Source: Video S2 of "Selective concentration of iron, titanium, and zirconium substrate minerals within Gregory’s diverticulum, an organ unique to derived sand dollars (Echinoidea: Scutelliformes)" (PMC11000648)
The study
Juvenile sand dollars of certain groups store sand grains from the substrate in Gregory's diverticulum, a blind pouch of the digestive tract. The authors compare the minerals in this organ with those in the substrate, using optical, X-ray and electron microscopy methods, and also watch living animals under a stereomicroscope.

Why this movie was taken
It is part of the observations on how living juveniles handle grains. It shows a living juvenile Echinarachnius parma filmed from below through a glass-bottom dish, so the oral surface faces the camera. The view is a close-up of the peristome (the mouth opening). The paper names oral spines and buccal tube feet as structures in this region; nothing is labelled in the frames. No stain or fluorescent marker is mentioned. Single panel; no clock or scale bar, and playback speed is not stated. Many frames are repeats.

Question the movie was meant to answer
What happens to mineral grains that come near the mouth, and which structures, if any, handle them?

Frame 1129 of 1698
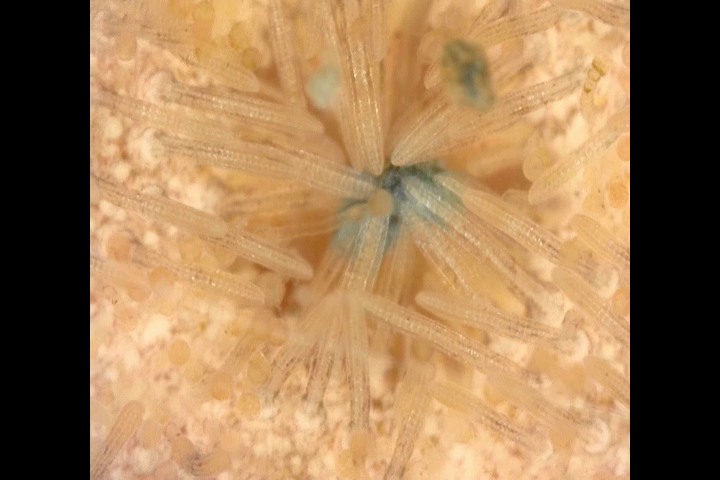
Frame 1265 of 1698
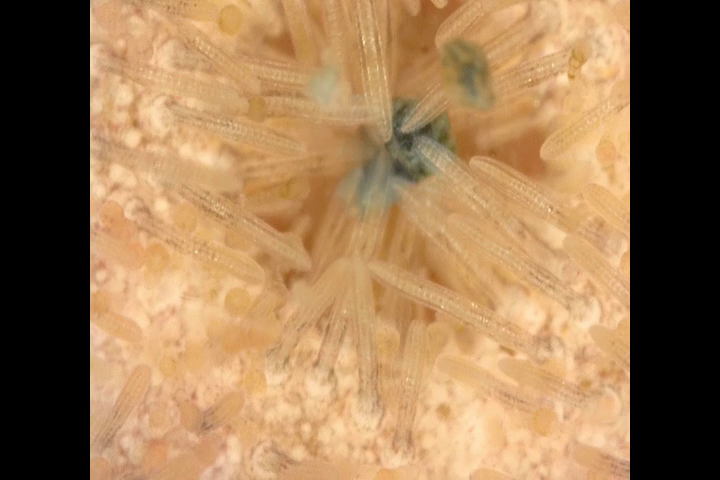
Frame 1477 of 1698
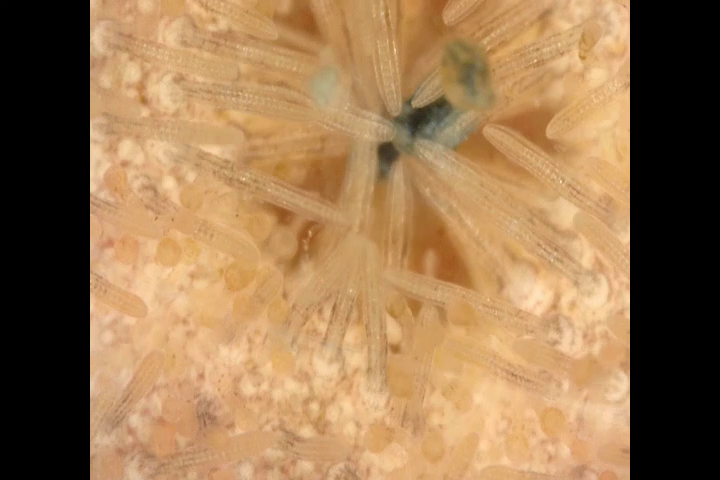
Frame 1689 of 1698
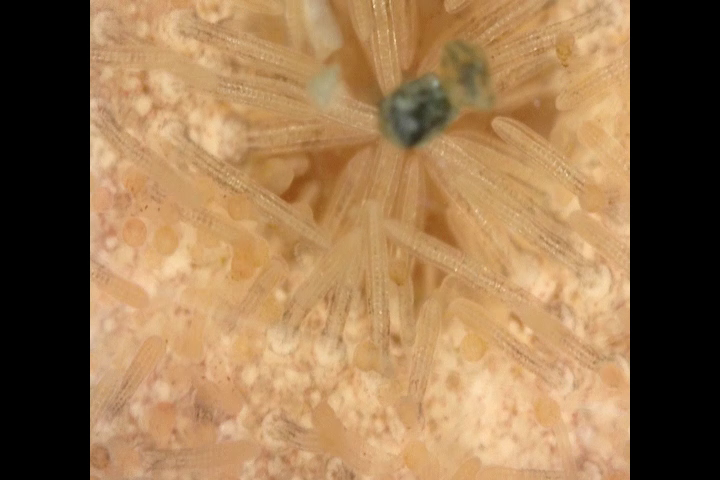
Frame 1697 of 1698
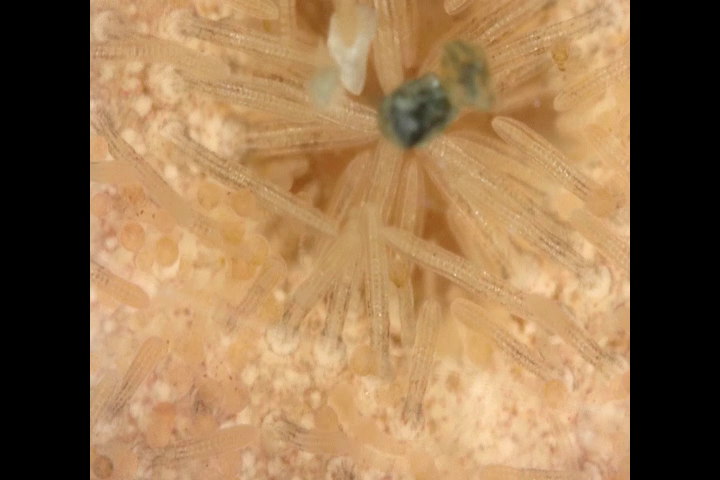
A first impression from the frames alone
The long dark grain shrinks to a sliver and leaves no haze under the spines: possible unseen uptake. Seen: through frames 1018-1406, dark grain lying under the translucent spines shows as a bluish haze beside the faceted grain. That haze shrinks (1357, 1406), becomes pale (1454), then gives way to a small dark patch (1477), a narrow strip (1503) and a remnant (1551). In the frames sampled from 1600 to 1697 there is no haze under the surrounding spines, and no grain is seen leaving. The long grain earlier measured longer than the faceted grain that now covers the centre. Inference: it is no longer lying flat in the spine layer, so it stands on edge behind the faceted grain or has passed into the peristome. This is stronger evidence for entry than simple loss from view, because the haze reports grains hidden by spines. It is not proof of swallowing.

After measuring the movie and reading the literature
Dark grain probably swallowed, but not proven
One dark sand grain held at a young sand dollar's mouth dwindles from view and was probably swallowed, as the authors' caption already says, but the film cannot prove it, because grains here also dwindle to slivers and then come back.

Entry into the mouth is not seen in this movie and cannot be tested from below. What can be tested is whether one dark grain really disappears, whether it escapes, and whether such a disappearance means much.

A juvenile sand dollar brings each grain through a crown of spines to a small mouth. The first reader saw a long dark grain, visible as haze through the spines, fade near the end. The fading is real: contours that outline the haze at 1357 and 1405 find no clear grain area beyond the faceted grain at 1564-1582 and 1636-1696. Escape was checked in all 100 available frames from 1399; none shows a dark grain outside the mouth area, although the same detector finds grains travelling in earlier. The long grain measures about 100 px, longer than the 75 by 62 px grain covering the mouth. Of five grains that reached the mouth, four are out of sight at the end.

Other measurements speak against a simple reading. The remnant vanishes at 1504-1519 and returns at 1531-1543. A dark speck appears at 1606-1618, between the sampled frames. Most important, shrinking to a sliver is reversible here: in both cases where the outcome can be seen, the grain came back. The long grain did so itself at 1003-1066, and the sister-video grain went from 6165 to 1743 and back to 7070 px. The remnant could even be an earlier, darker grain still at the mouth; its colour lies between the candidates.

The faceted grain's fate is clearer. It leaves the spines, blurs, and holds still within 3 px while the body shifts up to 9 px and returns. It has been put down on or near the glass, as in the ending of the rejection video.

My best account is that this one long grain was tipped up and taken in, about 60%; the main rival, about 30%, is a grain still on edge in the covered mouth. Seen: the loss, its relapses, no escape, the put-down. Untested: entry, the mechanism and any choice by mineral.

The paper already says this video shows swallowing and that tube feet and spines incorporate or reject grains. Figures 1 and 2 show anatomy and stored-grain sizes, not this behaviour. The finding is thus an example of the authors' own claim. What remains is small: the incorporation video also contains a put-down, and disappearance from below is weak proof of swallowing.

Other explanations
1. Grain on edge at or in the mouth behind the faceted grain, not swallowed (about 30%). For: 2 of 2 slivers with a visible outcome returned; speck at 1606-1618; covered centre. Against: it would have to stay upright and hidden to the last frame.
2. Escape sideways or hidden deeper among spines (about 5%). Against: 0 of 100 frames. A wholly hidden grain is not excluded.
3. Focus or light change hides it (about 5%). For: the faceted grain blurs and spines near it soften. Against: spines stay legible and the glass grain is still detected in all listed frames.
Separate question, compatible with any of these: the remnant at 1477-1549 may be one of the earlier very dark grains still edge-on at the mouth at 679-844, about 30%. Colour does not decide: remnant L 24-26, long grain 28-36, earlier dark grains 12-18.

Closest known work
Nearest: PMC11000648 (opened, the source): same animal and movie, claims incorporation in S2 and rejection in S3. Left as new: only the grain-level account (one grain lost, one put down in S2) and the caution that slivers return.
PMC2842294 (opened by keyword): juvenile Clypeaster subdepressus handle smaller particles with podia, hold them with the peristomial membrane and rasp them; different species, rasping rather than storage.
PMC13564506 (opened by keyword): Scaphechinus mirabilis lantern anatomy; no live grain uptake in the passages read.
Chia 1985, cited by the source for selection before ingestion: not opened.

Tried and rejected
A red-minus-blue mask merged the two grains. A ratio threshold also counted plain spine tips as haze and was discarded. Darkness did not identify the remnant. A first escape scan crashed on a missing frame and was rerun with slightly looser thresholds. The idea that loss of haze is by itself strong evidence of entry was rejected: 2 of 2 slivers with a visible outcome returned.

